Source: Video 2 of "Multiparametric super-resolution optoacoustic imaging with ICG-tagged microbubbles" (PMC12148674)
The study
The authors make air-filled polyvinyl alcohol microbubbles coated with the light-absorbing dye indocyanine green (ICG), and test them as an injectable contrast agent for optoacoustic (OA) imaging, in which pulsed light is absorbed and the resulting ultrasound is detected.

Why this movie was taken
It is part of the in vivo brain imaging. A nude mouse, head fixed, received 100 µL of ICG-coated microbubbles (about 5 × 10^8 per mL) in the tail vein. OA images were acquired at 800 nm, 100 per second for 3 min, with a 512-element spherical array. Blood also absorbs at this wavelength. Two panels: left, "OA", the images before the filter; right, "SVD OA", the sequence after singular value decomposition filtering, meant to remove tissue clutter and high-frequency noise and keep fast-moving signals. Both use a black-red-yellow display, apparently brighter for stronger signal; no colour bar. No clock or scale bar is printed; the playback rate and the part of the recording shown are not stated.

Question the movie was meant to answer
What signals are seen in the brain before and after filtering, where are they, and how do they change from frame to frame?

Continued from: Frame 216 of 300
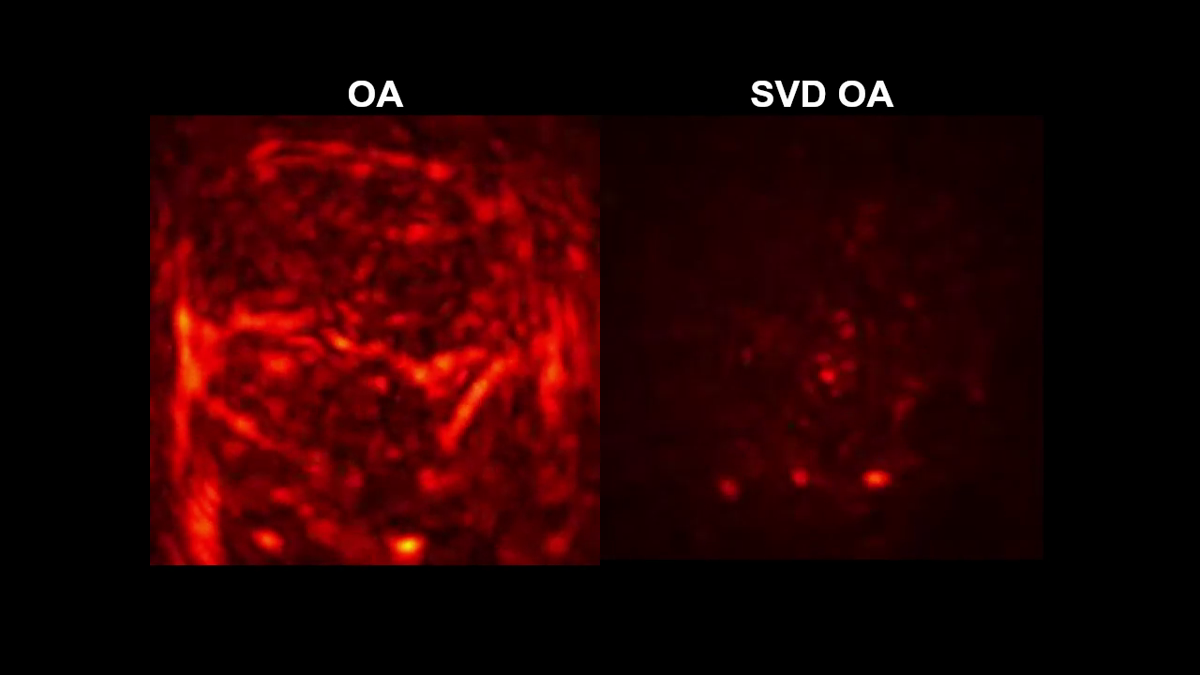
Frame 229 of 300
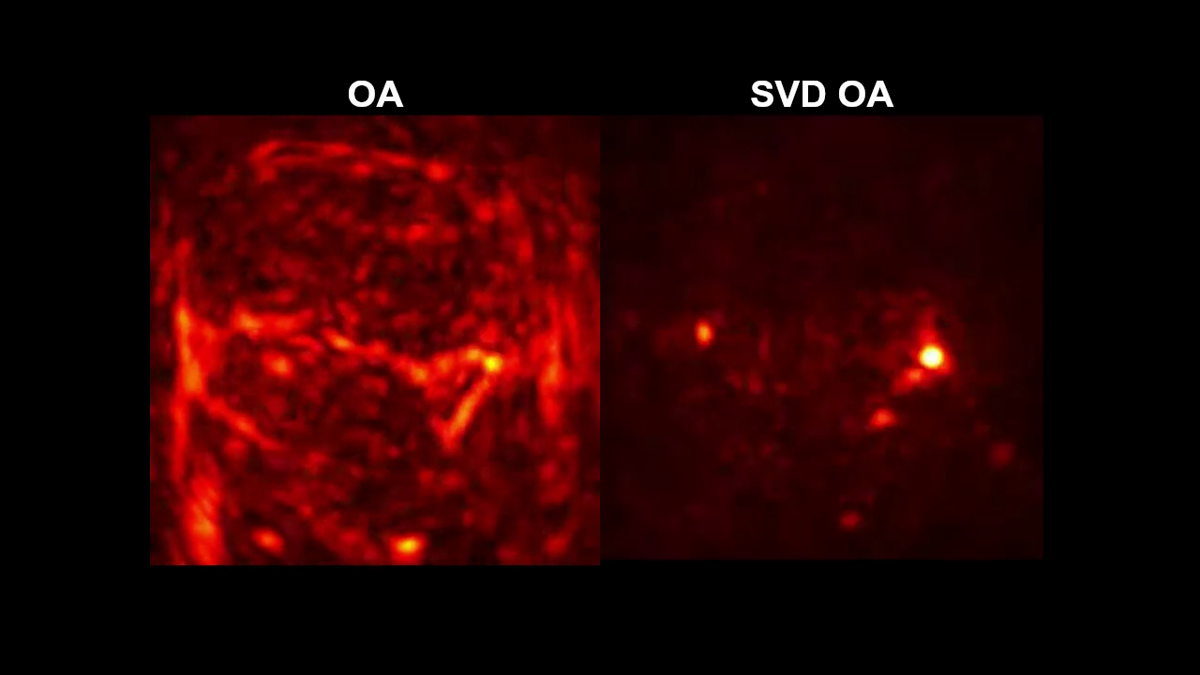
Blood carries more absorbers along the same oblique route, away from the transverse band. After the earlier spots faded, a moderate spot crept down the middle of the branch for several frames, with matching unfiltered signal; a strong one then shone at mid-branch, and the next frames showed spots past the visible end and farther out. The last steps fit one ICG-coated bubble or cluster in fast flow, but whether it is the slow one or a new arrival is unclear. The outermost spot has barely moved since, so the absorber may have slowed or turned in depth, or another may have followed it.

Elsewhere, a strong absorber between the band and the short transverse segment stepped inward and faded. Another then moved along that segment toward the first absorber's side and turned toward the arched vessel, repeating an earlier course. A much stronger absorber, probably a cluster, now lies at the junction with the band, bright before filtering and tailing into the branch. With another spot near the branch's lower end, several particles seem to be in this region at once. A new spot near the band's opposite limb shows no link to this route. The larger vessels are unchanged.

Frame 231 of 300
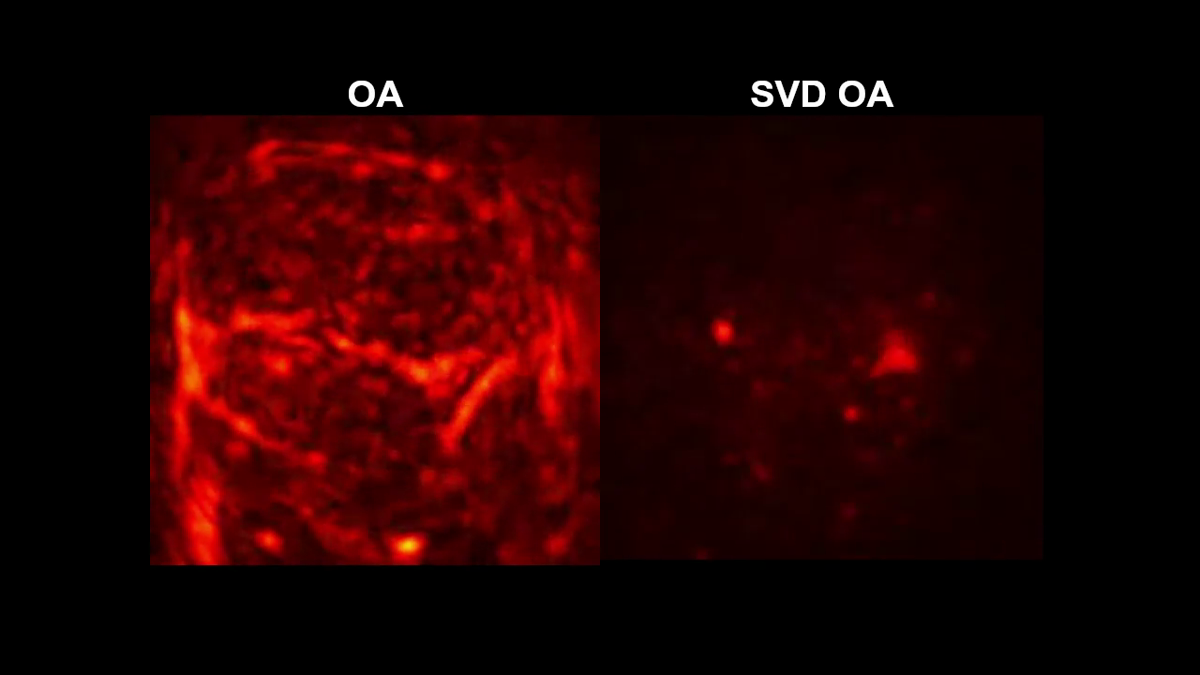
Blood on both sides of the head again seems to carry absorbers toward the middle. The strong absorber at the junction did not follow the oblique branch: over two successive steps its filtered signal moved inward along the transverse band, dimming into a broad patch, while the junction's extra unfiltered signal disappeared. The steps are short compared with earlier passages along the band. An ICG-coated bubble cluster that is stretching out, breaking up or changing depth could explain this, though the filter may also be suppressing a slower signal or leaving an imprint. Near the band's opposite limb, the smaller spot also shifted inward, so a sideways movement of the whole head cannot explain both.

The spot near the branch's lower end also moved inward and weakened, perhaps through an unresolved small vessel. The junction region therefore probably feeds overlapping routes rather than one path down the branch. In mice, transverse sinuses usually drain outward from the midline, so repeated inward flow weakens that identity for the band and fits an artery supplied from the side better, although depth and orientation are unknown. The outermost spot barely moved and faded.

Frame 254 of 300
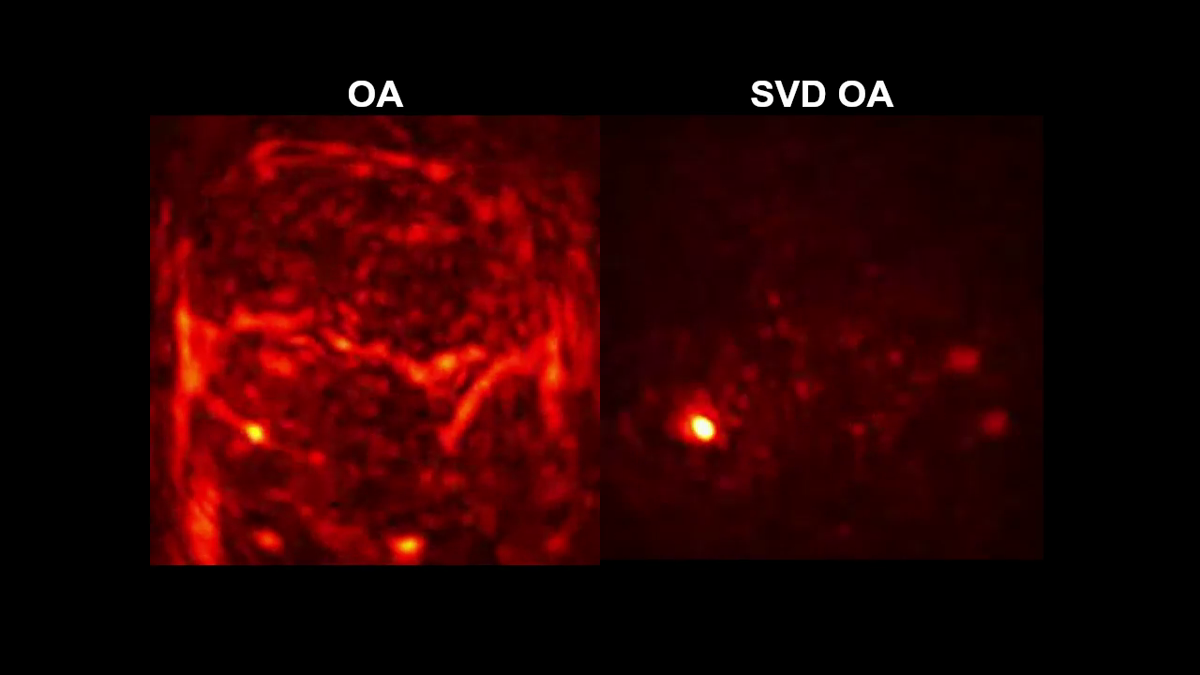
Blood has brought a very strong absorber, most likely an ICG-coated bubble cluster, along the thin oblique vessel that leaves the lateral tract on the first absorber's side. Its entry is visible: two frames ago a weaker spot lay at the tract, one frame ago a very strong one was in the vessel's outer part, and now it lies farther inward, brightening the resolved vessel before filtering. This vessel therefore flows away from the lateral tract, like the oblique branch on the other side.

The preceding inward-moving signals had vanished within four frames. After a quieter phase, a moderate spot lit the other oblique branch's upper part and, four frames later, one lay lower down with matching unfiltered brightening; this fits descent, but the gap makes the link weak. Meanwhile, a strong absorber near the opposite lateral tract moved inward over four successive frames, between the band and the short transverse segment, with unfiltered signal at some positions, and faded near mid-head. It is not the current one, since it ended its run before the other entered at the far tract.

The large vessels keep their pattern. Two moderate spots now lie at the other branch's upper end and along its lateral tract, which fits a lateral supply.

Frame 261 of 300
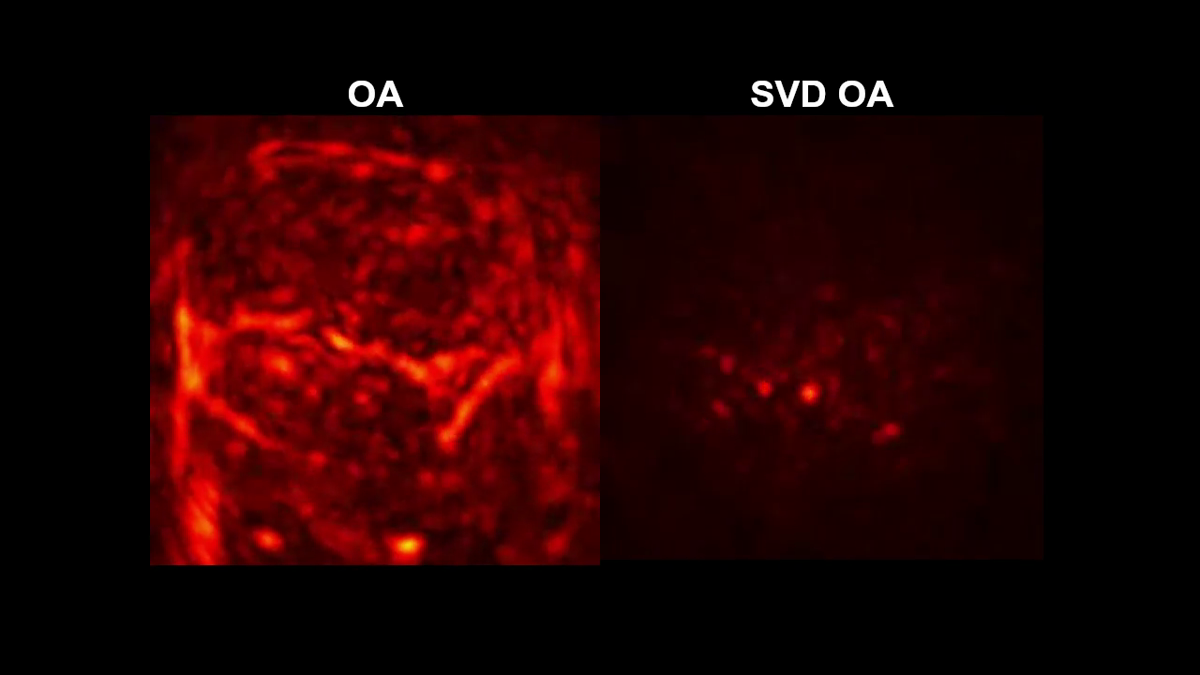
Blood seems to feed the oblique branch from its lateral end, then divide at the junction with the transverse band. One absorber, probably an ICG-coated bubble or small cluster, stepped from the upper branch through the junction and inward along the band, brightening the unfiltered vessel at the band's angle, then left the band and slowed near mid-head. Another passed from mid-branch to its lower end and then well beyond in successive frames. A weaker one is now repeating that descent more slowly, having reached the lower end. These ordered steps support the split route and a lateral supply, though separate particles could still mimic single tracks.

On the opposite side, an absorber behind the band's limb also moved inward and slowed, while the very strong one crept inward and faded. The two slowed spots now sit on either side of mid-head, dimming. They may have entered narrower vessels or turned in depth, and filtering may be suppressing slower signals; lodging is not excluded. The repeated inward flow makes a transverse sinus less likely for this path.

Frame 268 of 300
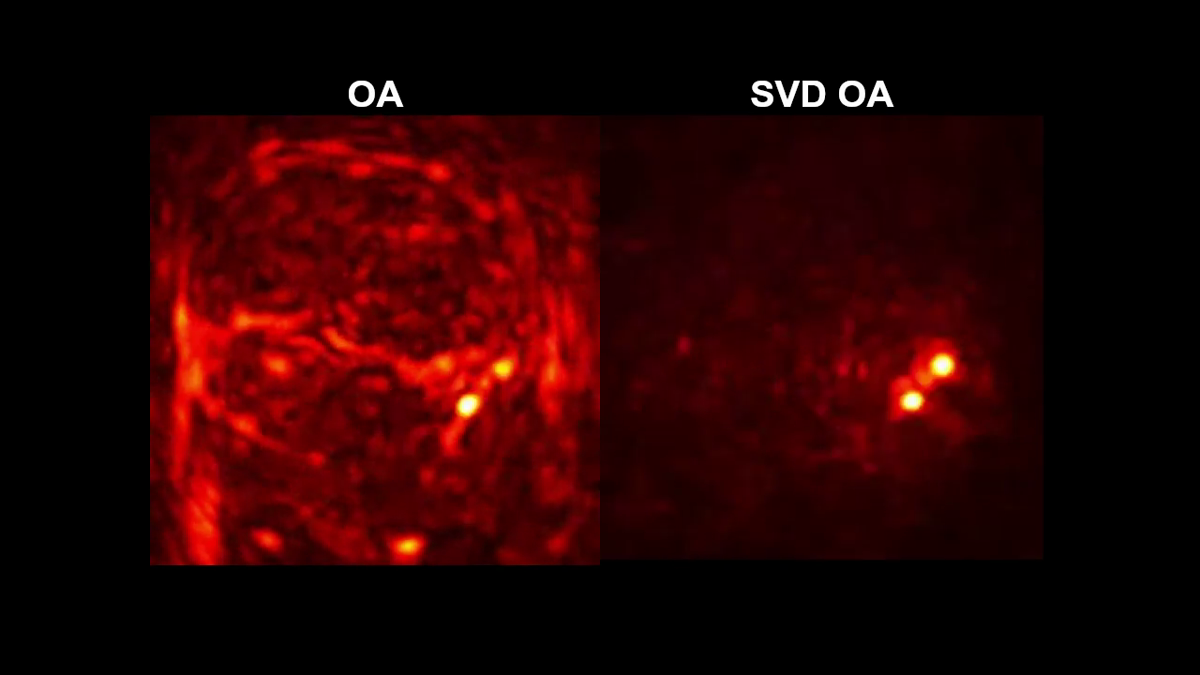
Blood has delivered two very strong absorbers into the oblique branch at once, probably ICG-coated bubble clusters travelling close together or one aggregate that has split. One sits near the lateral end and the other mid-branch, both as separate bright points even before filtering, and neither was there one frame earlier. Such abrupt arrival fits fast flow in a well-perfused vessel, but their entry point is unresolved, so they do not yet test the lateral supply.

Before this, a fainter absorber stepped from the band's angle inward, another moved inward ahead of the band and slowed, and the weak one at the branch's lower end edged just past it. These repeat the earlier split route. The stronger slowed spot at mid-head barely moved for several frames, drifted slightly back toward the branch's side, then was lost, which argues against lasting lodging. Its fainter partner shifted similarly before fading, so slight tissue motion could explain that drift.

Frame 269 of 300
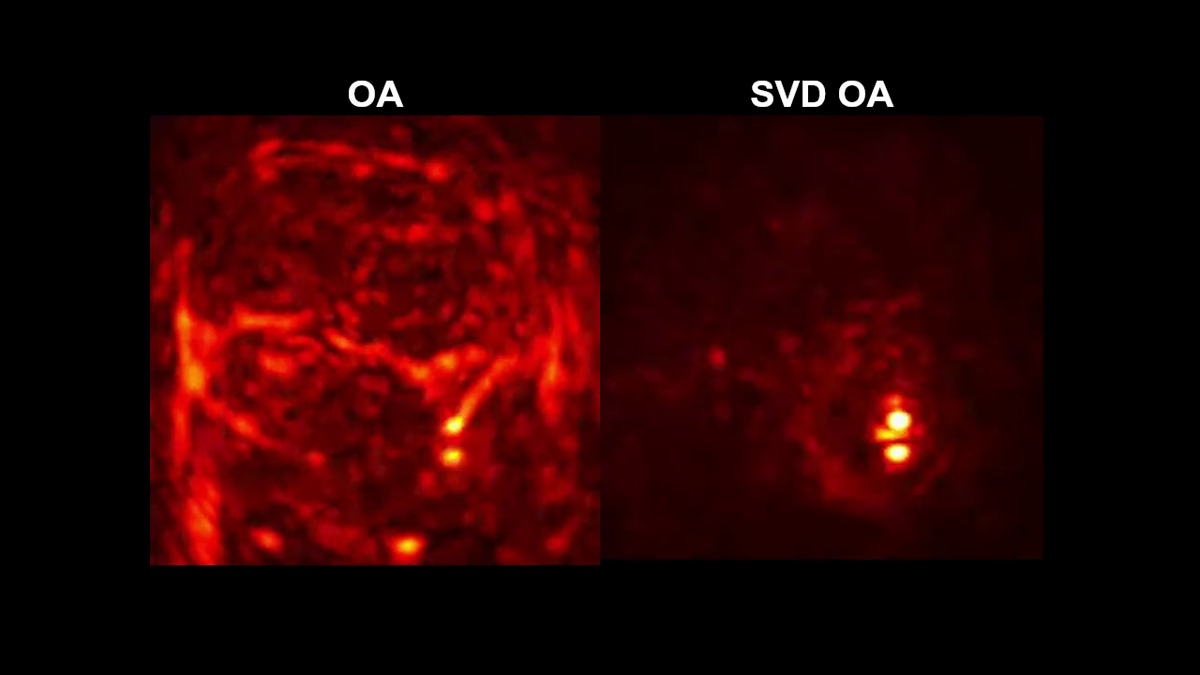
Blood carried both strong absorbers down the oblique branch together, the best evidence yet that this vessel flows from its lateral end away from the band. In one frame the mid-branch absorber moved just past the visible end, and the lateral one reached the lower end. Both are still bright before filtering, and the upper branch behind them is back to ordinary blood level, continuous with the lateral tract. Two ICG-coated bubble clusters displaced along one vessel are hard to explain by pulsation, and the pair now supports the lateral supply. Neither turned inward along the band.

If they kept their order, the follower travelled farther and the gap narrowed, so the leader may have slowed or turned in depth past the branch's end. The leader is strong where no vessel is resolved, so the perfused path probably continues there. On the opposite side, a weak spot lies farther inward than before, possibly repeating the earlier inward flow.

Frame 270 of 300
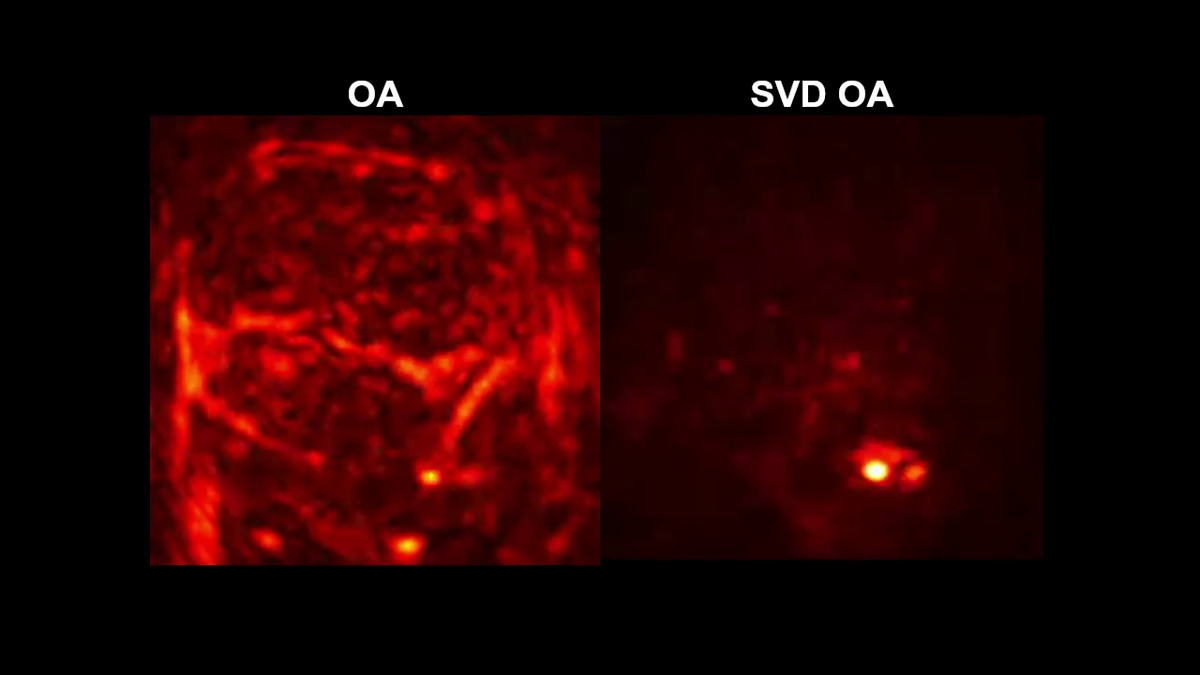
Blood has carried both strong absorbers out of the oblique branch into territory where no vessel was resolved, and they now lie side by side instead of in line. The stronger, still bright before filtering, is toward mid-head; the other is more lateral and has dimmed to about blood level. The branch's lower end has cleared, so neither lodged there. The simplest reading is that the perfused path forks just past the visible end and the two ICG-coated bubble clusters took different daughters, though vessels overlapping in depth could look similar. Which was the leader is unclear, because either spot lies within one plausible step of it.

The weaker one may have thinned out or turned in depth, or could partly be an artefact beside the strong source, although it also appears before filtering. On the opposite side, the weak spot edged inward again and faded, consistent with the earlier inward flow but too faint to add much.

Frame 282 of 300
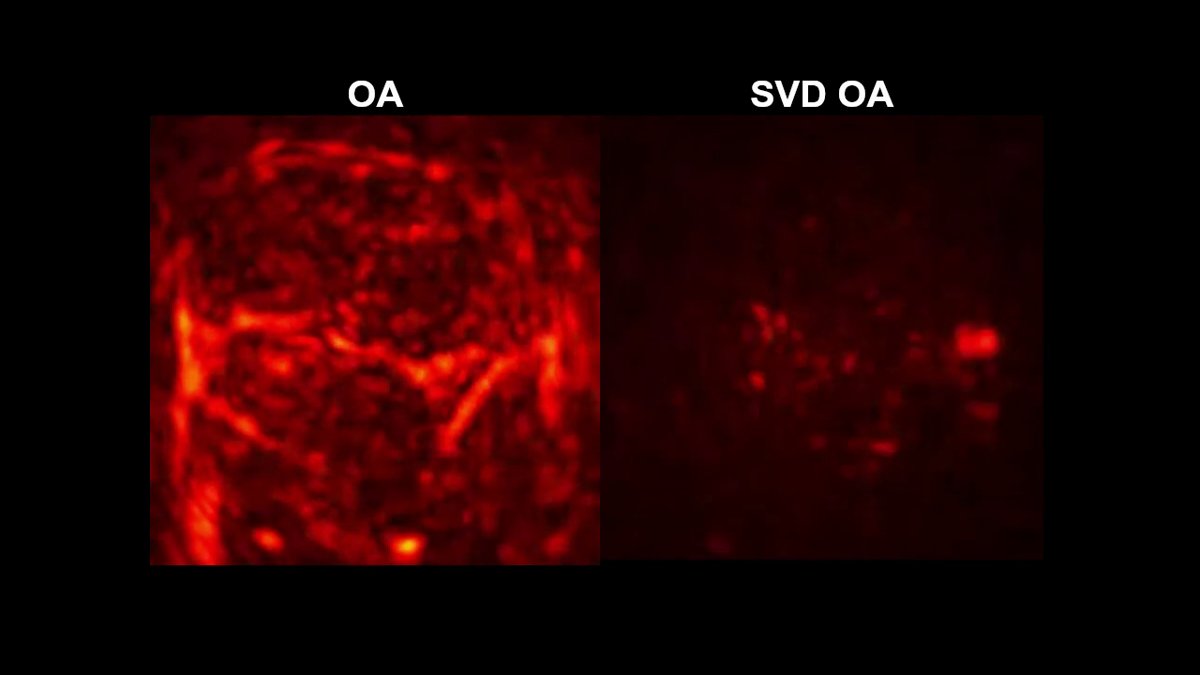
Blood carried at least the stronger absorber away from the area past the oblique branch: it lay farther along one frame later, still bright before filtering, then at the edge of the imaged field, so it probably flowed out of view. The more lateral one left only a faint spot near its place. A moderate absorber meanwhile appeared ahead of the band, near the lateral tract, and stepped inward before fading, while a weak one on the opposite side also edged inward.

After a quiet phase, an absorber lit the band's angle, raising the unfiltered signal too, and a weaker spot then lay farther inward along the band. That agrees with earlier inward flow. Separately, a weak spot moved over three frames from mid-branch to the branch's lower end, where one lies now. The two probably are different particles, so they give no evidence that the band feeds the branch.

A strong, broad signal now marks the lateral tract where it meets the branch's upper end, with matching unfiltered brightening. ICG-coated bubbles entering by the proposed lateral route could explain it, but so could pulsation of the tract, which shows a second patch, while weak spots also dot the opposite limb.

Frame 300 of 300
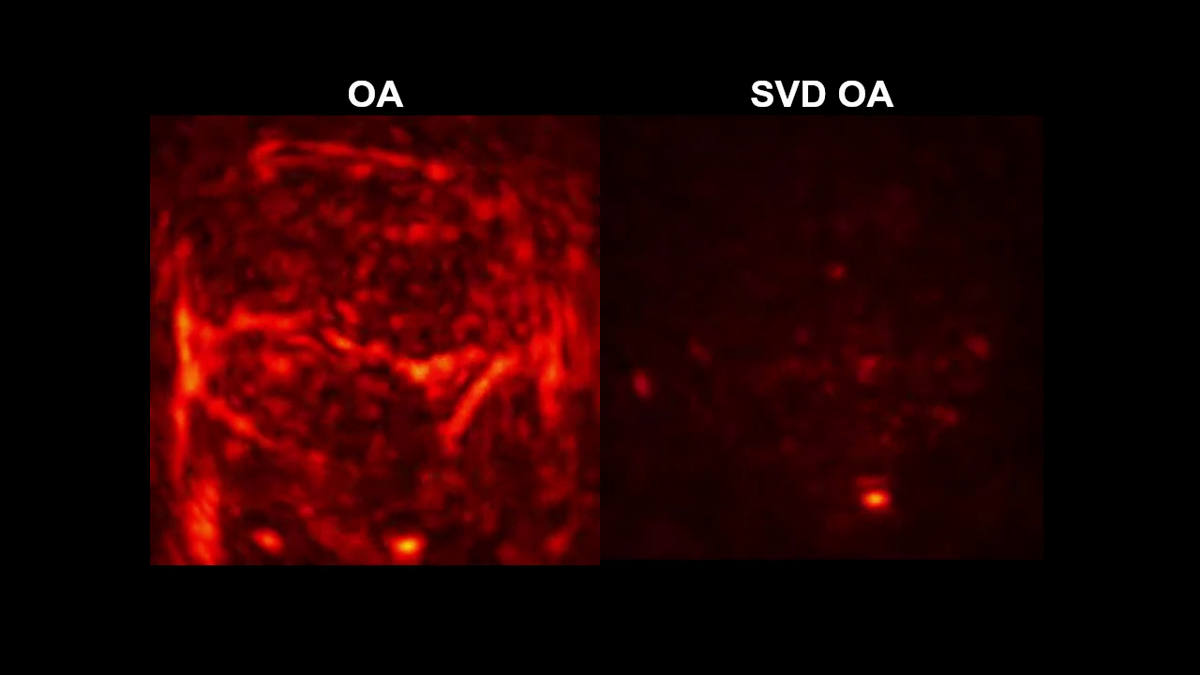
Blood carried two more strong absorbers down the oblique branch, probably ICG-coated bubbles or clusters. The lateral tract's broad signal vanished within one frame as a very strong absorber appeared in the middle of the branch, bright before filtering; the next frames showed it just past the lower end, then farther on and dimmer. Entry of a bubble or cluster from the tract is therefore more likely than pulsation, although the first jump is long. A second strong absorber lit the upper part of the branch one frame before the end, again with an unfiltered rise, and now a spot lies at about the same outlying place as the first reached. The final jump is also long, so separate particles are not excluded, but repeated descent explains both better than a local fluctuation. It supports a perfused path past the visible end that the unfiltered vessels do not resolve.

On the opposite side, a weak absorber near the lateral tract moved inward and brightened sharply, then slowed and faded, repeating the earlier inward flow. Neither strong signal lingered at its bright positions in the branch. The recording ends with the large vessels unchanged and absorbers still arriving intermittently.

